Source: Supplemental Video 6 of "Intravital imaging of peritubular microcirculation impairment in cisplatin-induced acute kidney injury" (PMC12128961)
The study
The authors image the exposed left kidney of living, anaesthetised male mice with a video-rate (30 frames per second) laser scanning confocal microscope. Acute kidney injury is induced with one intraperitoneal dose of cisplatin (20 mg/kg), and blood flow in the capillaries around the tubules is studied, along with neutrophils.

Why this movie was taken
To view neutrophils and capillary flow together in a cisplatin-treated LysM-GFP/+ mouse. Time after cisplatin is not stated for this movie. Green: LysM-GFP cells (used to follow neutrophils; not exclusive to them); tubules can also autofluoresce. Red: transferred DiD-labelled erythrocytes. Blue: injected TMR-dextran, marking vessels. Left panel, raw movie; right panel, erythrocyte (RBC) mapping derived from it. In the paper's methods, such mapping uses a maximum projection of DiD signal over 900 frames (30 s), so red there is not a snapshot. The printed clock runs from 0 to about 29.6 s. No scale bar is visible.

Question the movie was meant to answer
What is the relation, if any, between the positions of LysM-GFP cells and erythrocyte passage through nearby capillaries?

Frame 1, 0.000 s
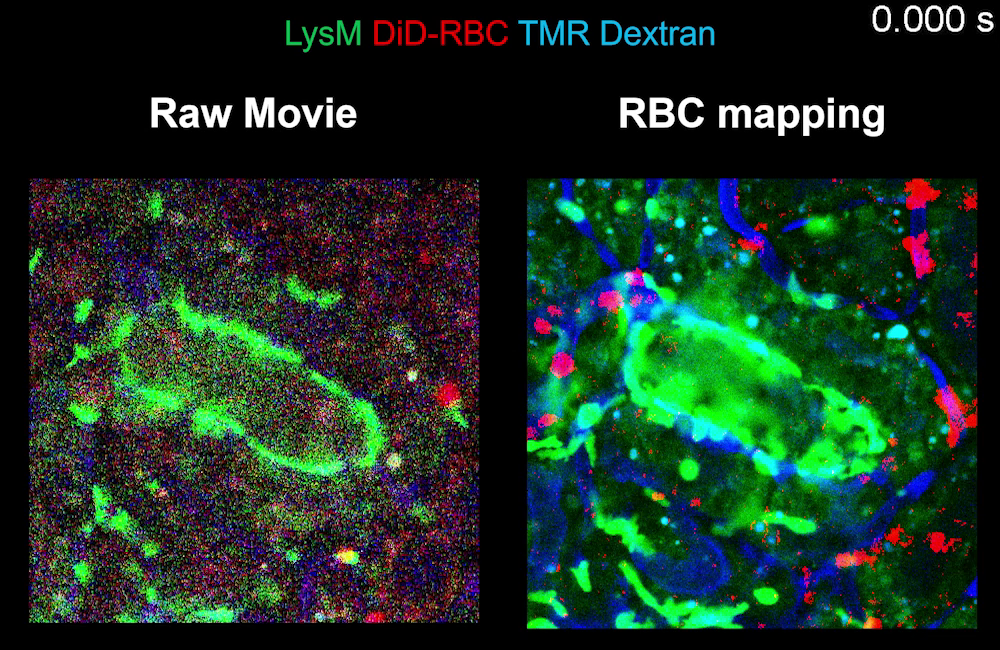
The peritubular capillaries form a low-pressure mesh around the kidney tubules, supplying oxygen to the epithelium and carrying away what it reabsorbs. Their lumens are about as narrow as a blood cell. Erythrocytes squeeze through quickly, in or near single file, whereas a stiffer, adhesive neutrophil can slow or plug a branch, as in lung capillaries after kidney injury (PMC12077900). Cisplatin injures tubule cells, and in mice the inflammation that follows brings neutrophils into the kidney (PMC4549748). The movie asks whether erythrocytes still pass where LysM-GFP cells sit.

Already at time zero, LysM-GFP cells form an almost continuous cuff around one elongated profile, probably a tubule, with more scattered nearby. Many are stretched lengthwise, as if moulded to capillaries, and in the map several overlap dextran-marked plasma. That suggests an intravascular position, although cells lying above or below a vessel would look similar, and resident macrophages or tubule autofluorescence may contribute to the signal.

The map places erythrocytes mostly in segments away from the cuff and at a junction by one end of it, with little along its flanks. It pools only about the first second of DiD signal, and drops signal that stays put, so this sparseness mostly reflects how few labelled erythrocytes cross in a second and says little about passage. Only transferred cells carry DiD, so unlabelled flow is invisible.

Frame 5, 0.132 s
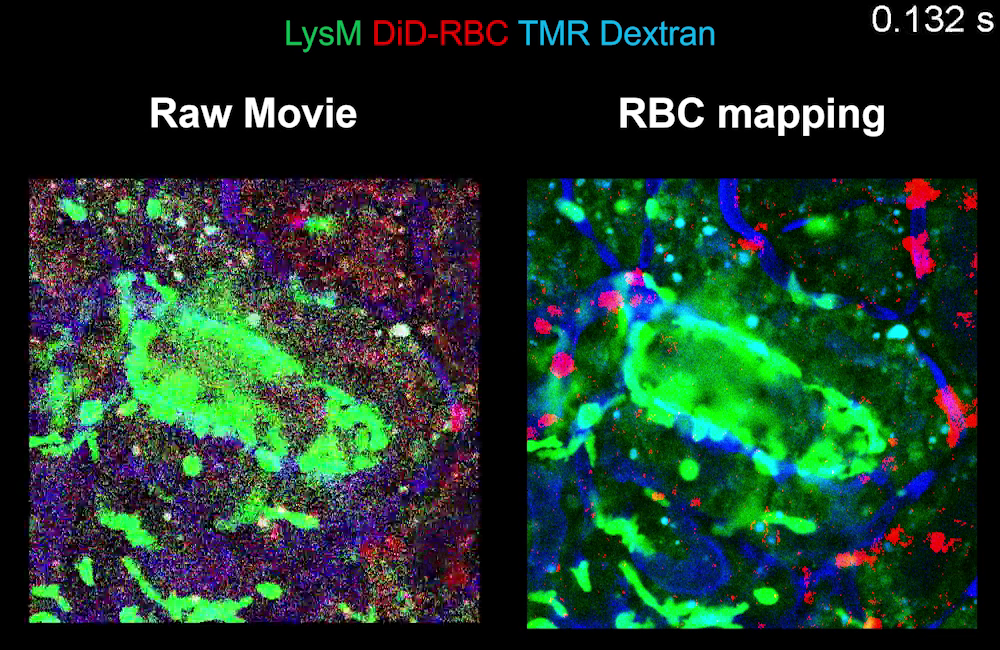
The LysM-GFP cells probably did not rearrange here; the tissue most likely shifted in depth, perhaps with breathing or pulse. Neutrophils generally crawl micrometres per minute, so a thin rim becoming broad patches in 0.13 s is far too fast for migration or recruitment. The optical section now cuts the wall of the same profile differently, showing LysM-GFP cells spread over its flanks and one end. The diffuse signal between them could be out-of-focus cells or tubule autofluorescence.

This view closely matches the map, with dextran-marked capillaries emerging above the profile and beside it, so the LysM-GFP and dextran layers of the map probably come from this section rather than from the one at time zero. The map itself has not changed, and its erythrocyte signal is still sparse along the cell-lined flanks.

One DiD erythrocyte lies in a side capillary where the map also records signal, but with the plane shifting, its transit cannot be followed. Flow remains untested.

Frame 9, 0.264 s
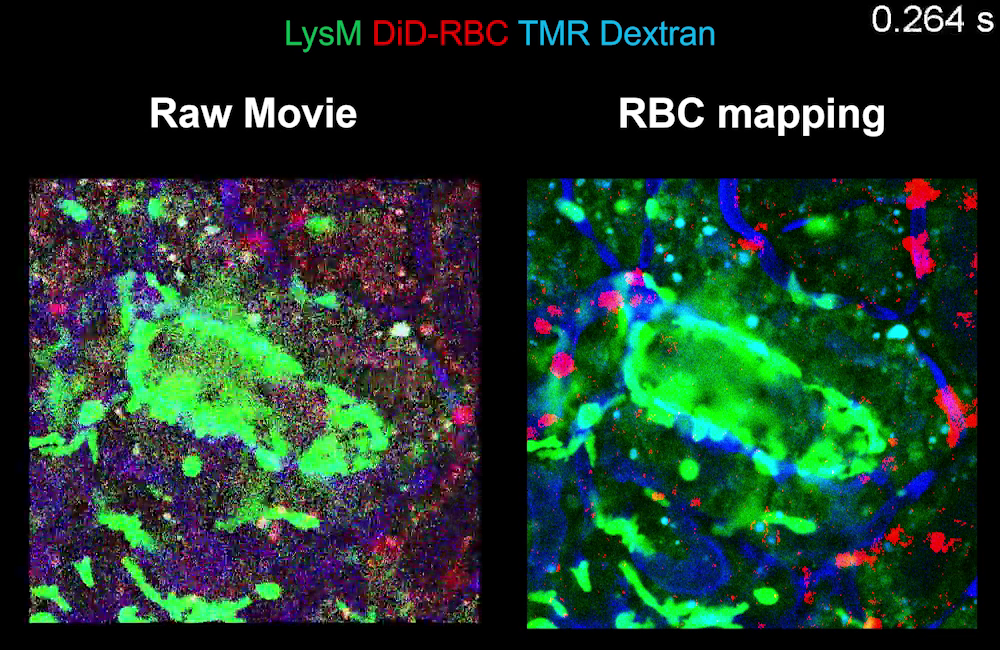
Erythrocytes are probably passing through some capillaries outside the cuff, while the LysM-GFP cells hold their places. One DiD signal appears to the side of the cuff's upper end, and another at a dextran-marked capillary above it. Both were absent or indistinct 66 ms earlier. Both lie at or close to mapped sites, but the map already pools this whole first second, so that match is not independent evidence. Such sudden appearances fit cells carried by plasma, although neither can be followed along a path.

In the opposite side capillary, DiD signal weakens and then brightens again at almost the same spot. This could be one lingering erythrocyte that flickers with noise or focus, or one cell replacing another.

The steady cuff supports tissue movement, now settled, as the cause of the earlier jump. Its stillness does not show that the cells are arrested, since even crawling neutrophils would barely move in 0.13 s. No clear erythrocyte appears along the cuff's flanks, but so short a window cannot establish blockage.

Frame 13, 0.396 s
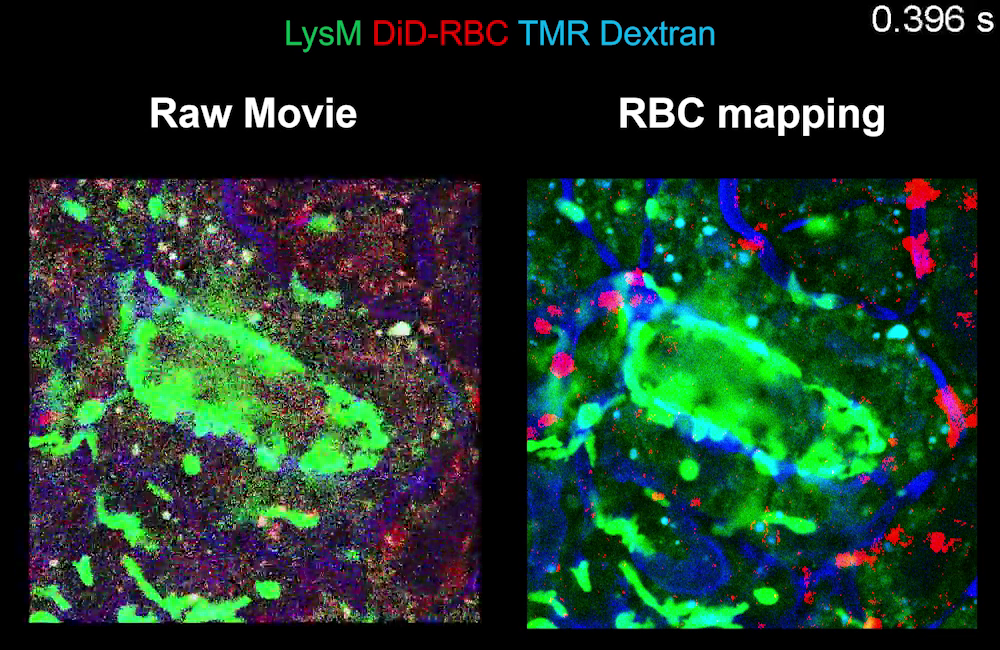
Erythrocytes are turning over in the capillaries outside the cuff, and not at one speed. The DiD signals beside and above the cuff's upper end are gone within 66 ms, as expected of cells carried quickly by plasma. The one in the opposite side capillary stays through 0.330 s and is absent by 0.396 s, although its dextran-marked vessel remains visible. This favours a cell that lingered and then moved on over noise, though a chain of replacements remains possible.

A new DiD signal now appears at a mapped site close to branched LysM-GFP cells beside the cuff. Nearby LysM-GFP cells therefore need not exclude erythrocytes, although the two may lie in different branches.

A more diffuse signal in the DiD channel, below and beyond the cuff's far end, stays in one place throughout. It is more likely autofluorescence or a lodged erythrocyte than flow. The map has no signal at its centre and also lacks other fixed spots, so it appears to record only signal that changes; a stuck erythrocyte would be missing from it. The cuff holds its arrangement, with no clear erythrocyte along its flanks.

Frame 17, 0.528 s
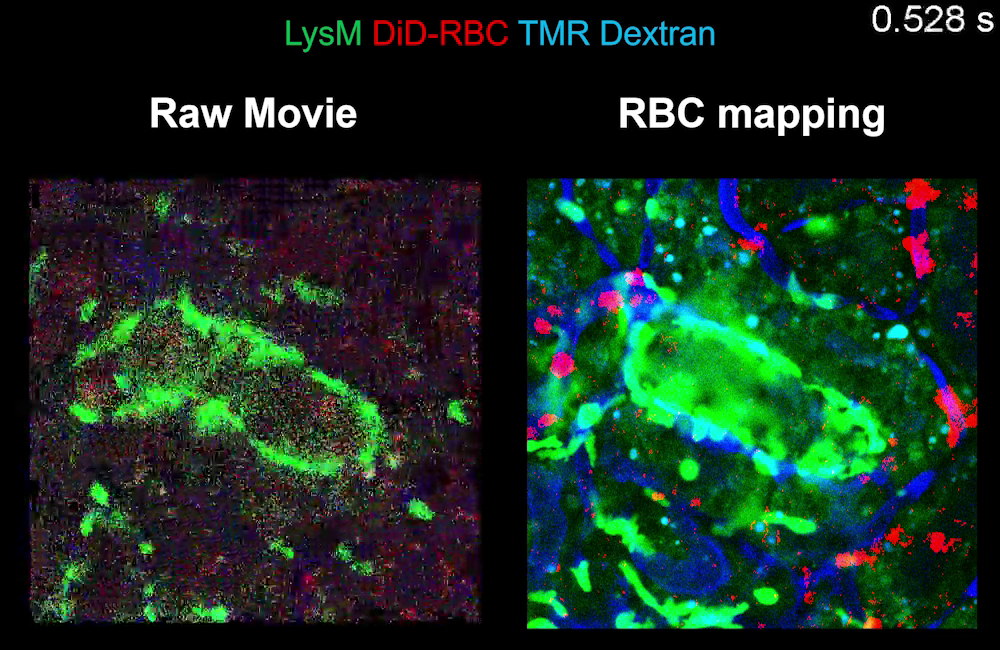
The kidney has probably moved in depth again, back toward the section seen at time zero, rather than the LysM-GFP cells redistributing. By 0.462 s their broad patches have become a thin rim, and by 0.528 s the section differs again at one end, where the rim pinches inward and a second outline shows. The cuff may therefore follow a bent tubule, or two neighbouring ones. A hold of about 0.3 s between jumps fits breathing better than a mouse's faster heartbeat, though one cycle cannot settle it. The interior dims as the rim sharpens, so much of the earlier diffuse signal was probably out-of-focus cells wrapped around the tubule.

At 0.462 s a DiD erythrocyte appears by the cuff's upper end, close to LysM-GFP cells, and is gone by 0.528 s, through flow or loss of focus. It matches a mapped site although the section had already shifted, so the map probably pools erythrocytes from more than one depth. The fixed DiD signal beyond the far end also drops out as the section changes, as a stationary structure at the other depth would; a separate spot nearby at 0.462 s is more likely another erythrocyte. Passage along the flanks remains untested.

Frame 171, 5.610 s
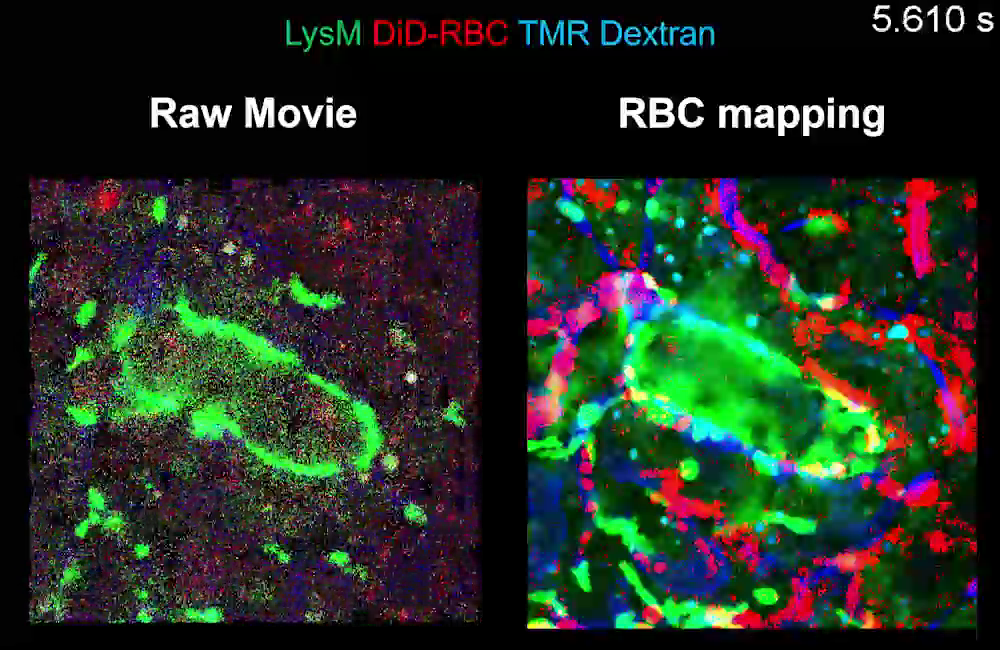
Over these five seconds, erythrocytes have passed through much more of the capillary mesh, including beside the LysM-GFP cuff. The map is a running accumulation that advances about once a second, and DiD now covers about 17% of the field against 4% in the first second. Early sparseness therefore mostly reflected little elapsed time.

Signal now runs along the far part of the cuff's upper flank and overlaps LysM-GFP cells at its ends. At 5.280 s DiD appears at the tip of an elongated LysM-GFP cell above the cuff, lies just beyond it at 5.346 s, and is then gone, consistent with an erythrocyte passing. Another flashes at the cuff's far end at 5.412 s. The rest of the upper flank and the middle of the lower flank remain largely unmapped, possibly from poor passage, few labelled cells or depth mixing.

The cuff keeps its arrangement. A depth cycle of about 0.5 s, or nearly 120 per minute, supports breathing.

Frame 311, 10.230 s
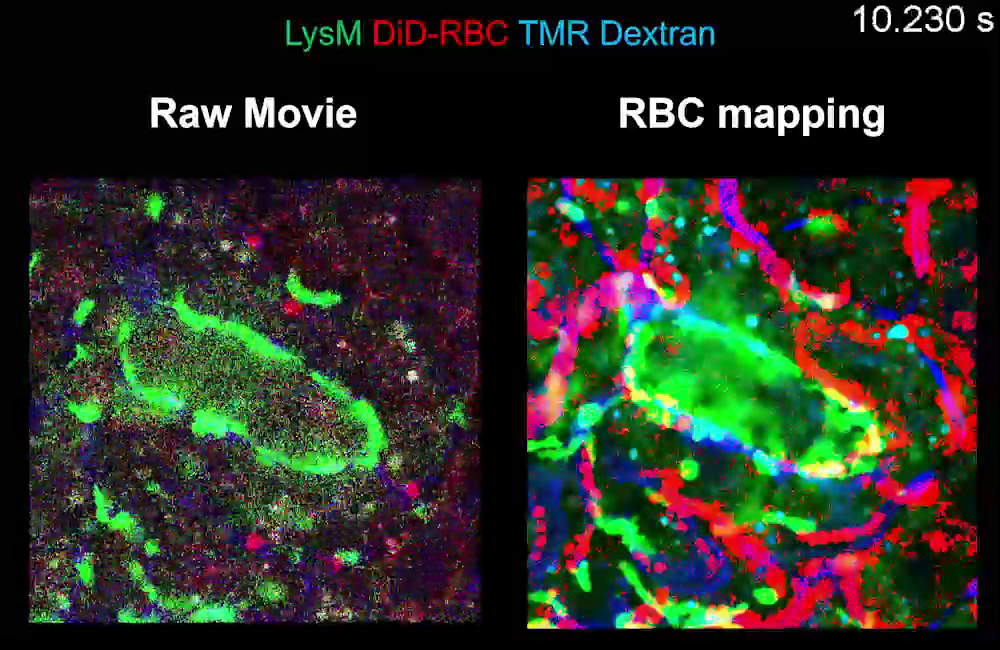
Erythrocytes are still reaching more of the mesh, and passage beside LysM-GFP cells now looks uneven rather than absent. Since 5.610 s the map has gained signal along both ends of the cuff's lower flank, a capillary above its upper end and several channels below.

At 9.702 s a DiD spot overlaps the near part of the lower flank. Another sits on the far upper flank at 10.098 and 10.164 s, where the cuff thins, and is gone by 10.230 s. It probably paused briefly, then passed or left focus. DiD also recurs beside the elongated cell above the cuff, so that site is probably used repeatedly.

The near upper flank and mid-lower flank remain largely unmapped after 10 s. Reduced passage there is now more plausible, though few labelled cells or overlap in depth could still explain it.

The cuff keeps its arrangement from one breathing cycle to the next, arguing against rolling or free-flowing cells but not slow crawling.

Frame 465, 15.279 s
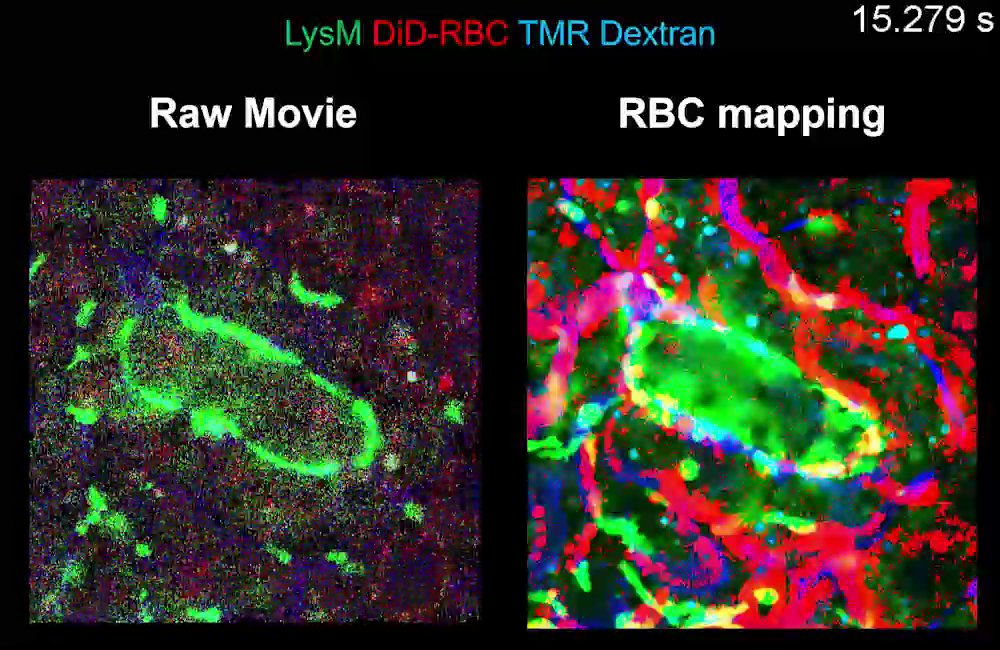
Erythrocytes have now reached the near upper flank of the cuff, which was almost unvisited at 10 s. From 13.530 s a DiD signal comes down from above onto that flank. It then overlaps the LysM-GFP cells there and runs along them to the junction at the cuff's upper end by about 14.06 s. Mapped coverage of the near upper flank rises from about 8% to 59%, so LysM-GFP cells lining that stretch do not seal it.

An erythrocyte can also be followed past a single LysM-GFP cell. During one breathing hold, DiD signal sits at the near tip of the elongated cell above the cuff (14.949 s), overlaps its body in successive positions through 15.147 s, and lies beyond its far end at 15.213 s. The steady progress while nearby cells stay still argues against tissue motion. Another DiD signal lingers at the near tip meanwhile, so entry may be briefly delayed. The erythrocyte may squeeze past in the same lumen or run just above or below it.

Below the cuff, another DiD spot steps toward it, covering about two erythrocyte widths in 66 ms at its fastest, and the map gains channels there too. The mid-upper flank and much of the mid-lower flank remain unmapped, so reduced passage is still possible at those places only. The cuff's arrangement persists.

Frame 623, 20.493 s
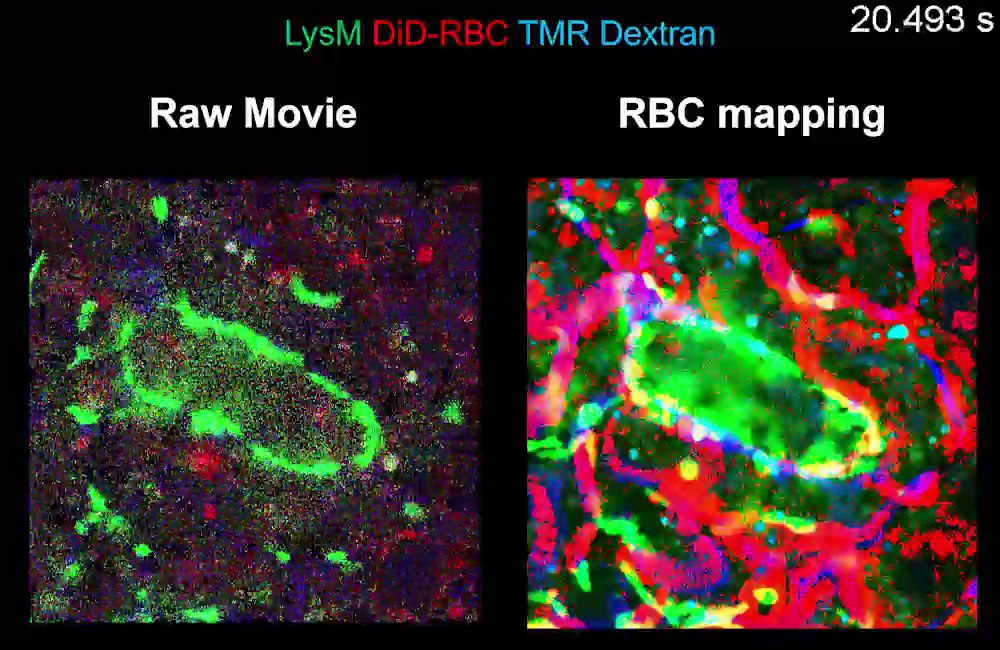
Erythrocytes keep threading past LysM-GFP cells, and one can be followed for about 0.5 s on a curved route below the cuff. Its DiD signal overlaps a small LysM-GFP cell at 19.965 s, advances, turns toward the cuff and covers ground quickest within the breathing hold around 20.229-20.361 s, at about two erythrocyte widths per 66 ms. It then slows beside a round LysM-GFP cell, partly overlapping it at 20.427 s, and is close to the lower flank by 20.493 s. The slowing could reflect narrowing by that cell, but also a bend, branch point or depth change. The signal is larger than most, so several erythrocytes may travel together.

Above the cuff, DiD again pauses at the elongated cell's near tip, crosses its body and reaches the far end by 20.361 s, so the earlier transit was probably not a one-off.

The map gains less than before, mainly in peripheral channels, with small additions on the mid-lower flank. The near upper flank stays about 60% covered, and the mid-upper flank is still nearly empty, so any reduced passage looks confined to the middle of the cuff. The cuff's arrangement persists.

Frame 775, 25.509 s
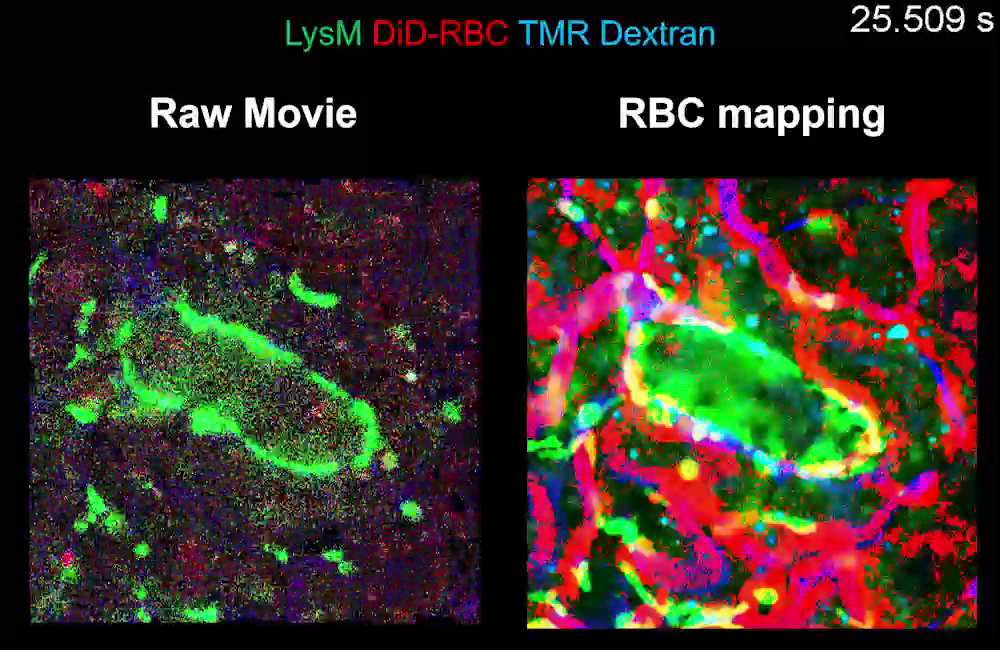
Erythrocytes use the near upper flank of the cuff again, by the same route as about ten seconds ago. From 23.661 s a large DiD signal descends toward that flank and hesitates just above it for roughly 0.2 s. After 24.123 s it overlaps the LysM-GFP cells and steps steadily along them, reaching the junction at the cuff's upper end by about 24.45 s. A repeated, same-direction transit marks a working capillary there, running alongside the LysM-GFP cells or just above or below them. The hesitation could come from narrowing, a branch or the depth shift that falls within it.

Since 20.493 s the map's gains cluster around the cuff: near upper flank, near end and near lower flank all fill further. The mid-lower flank is partly covered, while the mid-upper flank remains almost unvisited.

In one breathing hold, another DiD spot advances toward the cuff's upper end from 25.245 to 25.443 s in shortening steps, probably an erythrocyte slowing near LysM-GFP cells or a junction. Another approaches the elongated cell above the cuff, then stays near its near tip for about 0.2 s without clearly crossing. Repeated pausing here suggests a local restriction, though branch geometry or replacement by other erythrocytes could look alike. The cuff's arrangement persists.

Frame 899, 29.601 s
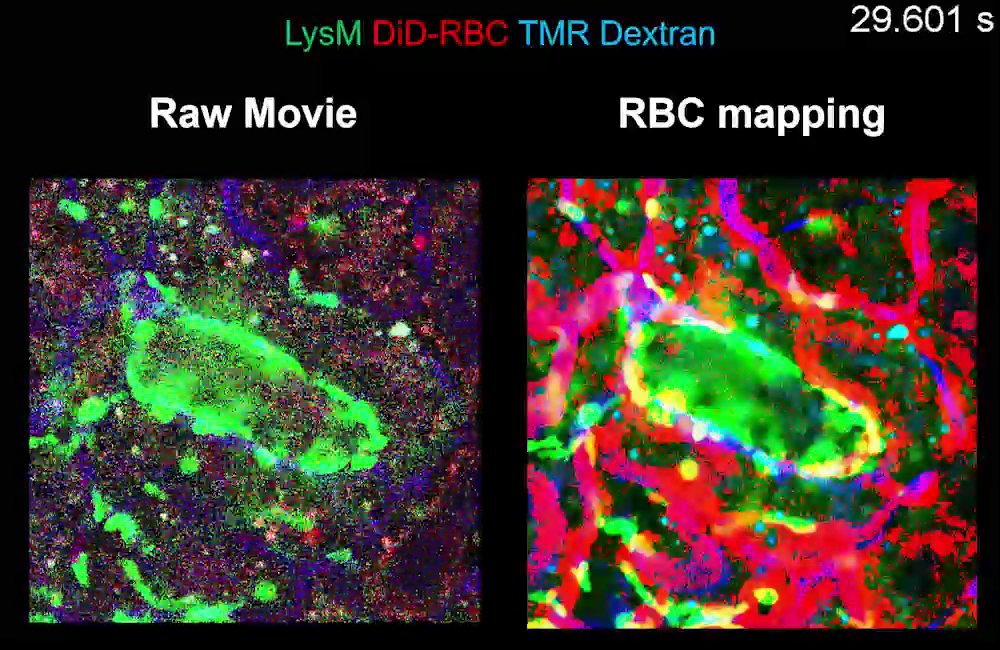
Erythrocytes are still passing along the near part of the LysM-GFP cuff. From 29.337 to 29.469 s, within one breathing hold, DiD signal overlaps the near lower flank, shifts to the cuff's near corner, then lies outside it toward the side capillary. This is probably one erythrocyte, perhaps several in succession, rounding the end of the tubule in about 0.13 s.

The spot in the DiD channel beside a small LysM-GFP cell high above the cuff is fixed. It has been there in every breathing hold at steady brightness and is missing from the map, so it is a lodged erythrocyte or autofluorescence, not flow.

The map still grows, by about 0.8% of the field per second, as it did over the previous five seconds. The mid-upper flank remains nearly empty. The mid-lower flank carries dextran, so plasma is present there; about half of that strip has been visited. Dextran alone does not show flow. The LysM-GFP cells have shifted by less than a tenth of an erythrocyte width between the first and last few seconds, so they are arrested or crawl very slowly while erythrocytes pass. Local obstruction remains possible but is not demonstrated, because the accumulated map shows where erythrocytes appeared, not how fast they moved.

